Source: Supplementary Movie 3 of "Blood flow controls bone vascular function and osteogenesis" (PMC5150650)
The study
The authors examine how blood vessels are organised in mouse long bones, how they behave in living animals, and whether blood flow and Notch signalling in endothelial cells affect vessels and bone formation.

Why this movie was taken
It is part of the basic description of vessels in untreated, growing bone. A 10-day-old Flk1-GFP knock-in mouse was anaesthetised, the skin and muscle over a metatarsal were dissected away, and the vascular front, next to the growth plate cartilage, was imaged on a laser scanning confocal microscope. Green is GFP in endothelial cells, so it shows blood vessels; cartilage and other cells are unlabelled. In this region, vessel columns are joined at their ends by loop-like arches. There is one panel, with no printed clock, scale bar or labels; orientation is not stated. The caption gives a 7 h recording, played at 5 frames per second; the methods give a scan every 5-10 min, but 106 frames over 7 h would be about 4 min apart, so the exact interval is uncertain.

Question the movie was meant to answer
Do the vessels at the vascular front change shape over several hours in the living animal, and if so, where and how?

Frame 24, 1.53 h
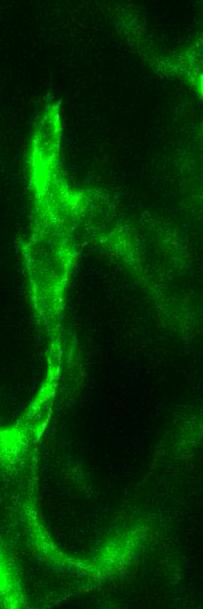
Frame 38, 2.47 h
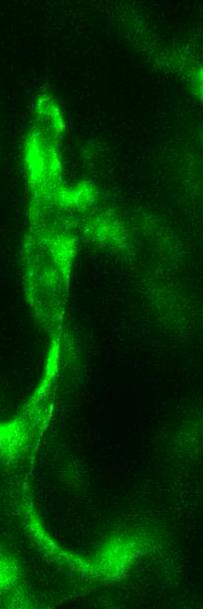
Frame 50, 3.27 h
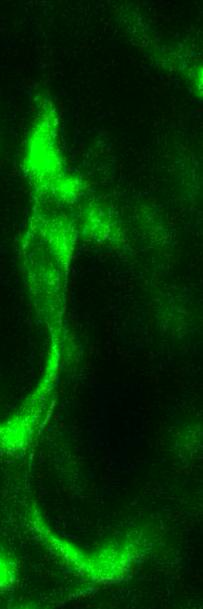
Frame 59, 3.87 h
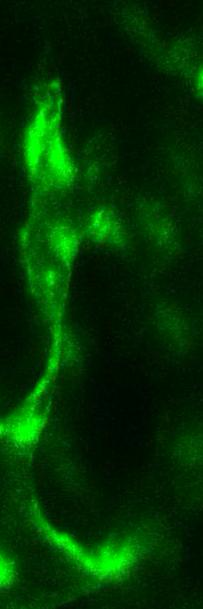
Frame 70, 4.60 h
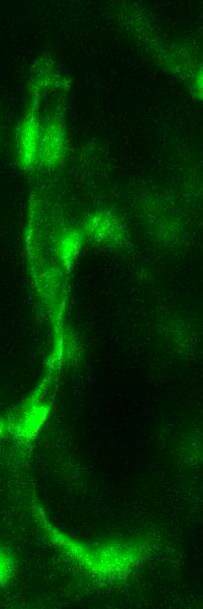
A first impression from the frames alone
A cell body reverses out of the side branch and takes a place in the tip wall. Seen: at 1.80 h a bright bar extends from the column into the side branch. By 3.00-3.27 h it rounds up. By 3.40-3.60 h it joins the base of the tip mass, by 3.80-3.87 h it forms the base of the second tip wall, and by 4.40-4.60 h that wall is an oval body well ahead of the branch corner. At 3.00 h three bright bodies are distinguishable (two tip walls and the bar), but at 4.60 h only two thick bodies lie behind a thin-walled chamber. Known: endothelial cells exchange positions and migrate within sprouts in other vascular beds. Inference: a branch cell may have reversed and entered the tip wall while an earlier wall cell spread thin to make the chamber. This would lengthen the column by recruitment and flattening rather than division. Cytoplasmic GFP hides borders, so the identity of the bodies is inferred.

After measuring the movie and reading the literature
Vessel cell body slides into growing bone bud
In one bud in a living young mouse, a bright, thick part of the vessel wall, probably one cell's body, slid from the mouth of a side loop into the side wall of a growing bone vessel bud over about two hours, but the one-colour movie cannot show whether a whole cell moved.

This is one event in one bud. Nuclei, cell borders and depth cannot be seen, so whether a whole cell changed place is untested.

Buds at the bone vascular front arise from arches, but which cells supply them is not described in this paper. From about frame 36 a bright bar lies on the front side of the side-branch mouth, apart from the bodies in the tip. A kymograph along the wall shows one unbroken ridge sliding from mouth to bud. Followed forward, the bar ends in the right bud wall in 54 of 54 tracking settings, about 58 px away. Followed backward from the final right body, only 36 of 54 settings return to the bar; 18 lead to a middle body already in the bud, so identity is likely rather than certain. Drift does not explain it: branch body and corner stay within a few pixels, and the bar closes a 35 px lag behind the opposite wall body to 5 px. The mouth loses about as much GFP as the bud gains, within limits of saturation.

Two parts of the first reading need correcting. 'Reversal' is too simple: the lobe belonged to an L-shaped mass at the corner, was already drawing toward the column, stretched out again and then withdrew. And flattening of another cell into the chamber is not supported. The middle body blends with the saturated left body and is not separate from f54. Between f60 and f70 the thick bodies lose about a third of their signal, mostly on the right, while the chamber gains none. Loss out of plane or local thinning fits as well.

The best explanation is that an endothelial cell's thick, probably nuclear, region moved along the continuous wall from arch into bud. A nucleus shifting inside a long cell that already spanned both would look the same. Cause and effect on bud length are untested.

The paper shows this bud in Fig. 3c, but its stills jump from 3 to 5.3 h, across the transfer; its schemes (Figs 3g, 7) draw bud outlines only. In Movie 4, 0 of 5 tracked bodies made such a transfer. The nearest known work follows endothelial somas in mouse cornea; overtaking and U-turns are known in explant sprouts and backward tip-cell migration in fish fin. What remains new is the setting. A nuclear reporter in z-stacks would decide it.

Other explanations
1. Nucleus and cytoplasm shift inside a long cell already spanning arch and bud; no recruitment (about 0.3, counted within the best explanation's 0.6). FOR: the bar begins as a limb of one L-shaped mass and stretches and retracts. AGAINST: nothing in these pixels excludes it.
2. The middle body becomes the final right oval, and the incoming body merges, fades or leaves the plane (0.25). FOR: 18 of 54 backward tracks; right body loses 44% at f60-f70 while landmarks away from the bud hold. AGAINST: forward, the middle body joins the left in 54 of 54 (saturation weakens this) and is not separate from f54.
3. Passive widening or forward pull of the mouth wall (0.1). FOR: the bud tip advances over the same period. AGAINST: corner and branch body stay within a few px while the bar moves ~50 px.
4. Drift, focus or display change alone (0.05). AGAINST: steps at most ~1 px, no sharpness jump, stable landmarks. Slow movement of the bud through the plane is not excluded.
5. A third cell flattened into the chamber wall; can be added to any of these. Not supported: the chamber gains no signal. Spread out of plane would be missed.
6. Division of the L-shaped mass at about f16-f24 (low). No rounding was noticed and no nuclei are visible.

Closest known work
Nearest opened: PMC6045577, intravital wounded mouse cornea. Endothelial cells followed by bright GFP soma; 13.7% migrate in perfused vessels, mostly against flow in venules. Same: soma movement along lumenised vessel walls in living mice. Differs: tissue, and no transfer from branch mouth to blind bud in the passages read. What is left as new: the setting, arch mouth to blind bud at the bone growth front, in one event.
- PMC6594931 (opened), aortic explant sprouts: nuclear tracking shows overtaking, U-turns and need for cell supply from the base. Differs: in vitro.
- PMC4275597 (opened), zebrafish fin: vein-derived tip cells turn and migrate backwards into arteries. Differs: opposite direction.
- PMC4961802 (not opened, abstract only): endothelial rearrangement in sprouts.
- PMC10937971 (opened), juvenile bone SMAD1/5 loss: bulging metaphyseal vessels; no cell tracking in the passages read.
Ten searches found no paper following endothelial cell bodies at the bone vascular front; closed-access papers were not searched.

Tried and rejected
- Drift or focus as full cause: rejected by registration, sharpness and landmarks.
- Flattening into the chamber by GFP accounting: chamber does not gain as bodies lose.
- My earlier statement that forward and backward tracks agree: true for one setting, but backward only 36 of 54 settings, so narrowed.
- Middle body alone: joins the left body in 54 of 54 forward tracks, but saturation makes this weak.
- Bar outer edge at threshold 120: contaminated by the branch after f40, so only level 160 up to f38 is used.
- Speed in micrometres: no scale bar, so not given.
- Repeat in Movie 4: 0 of 5 bodies.

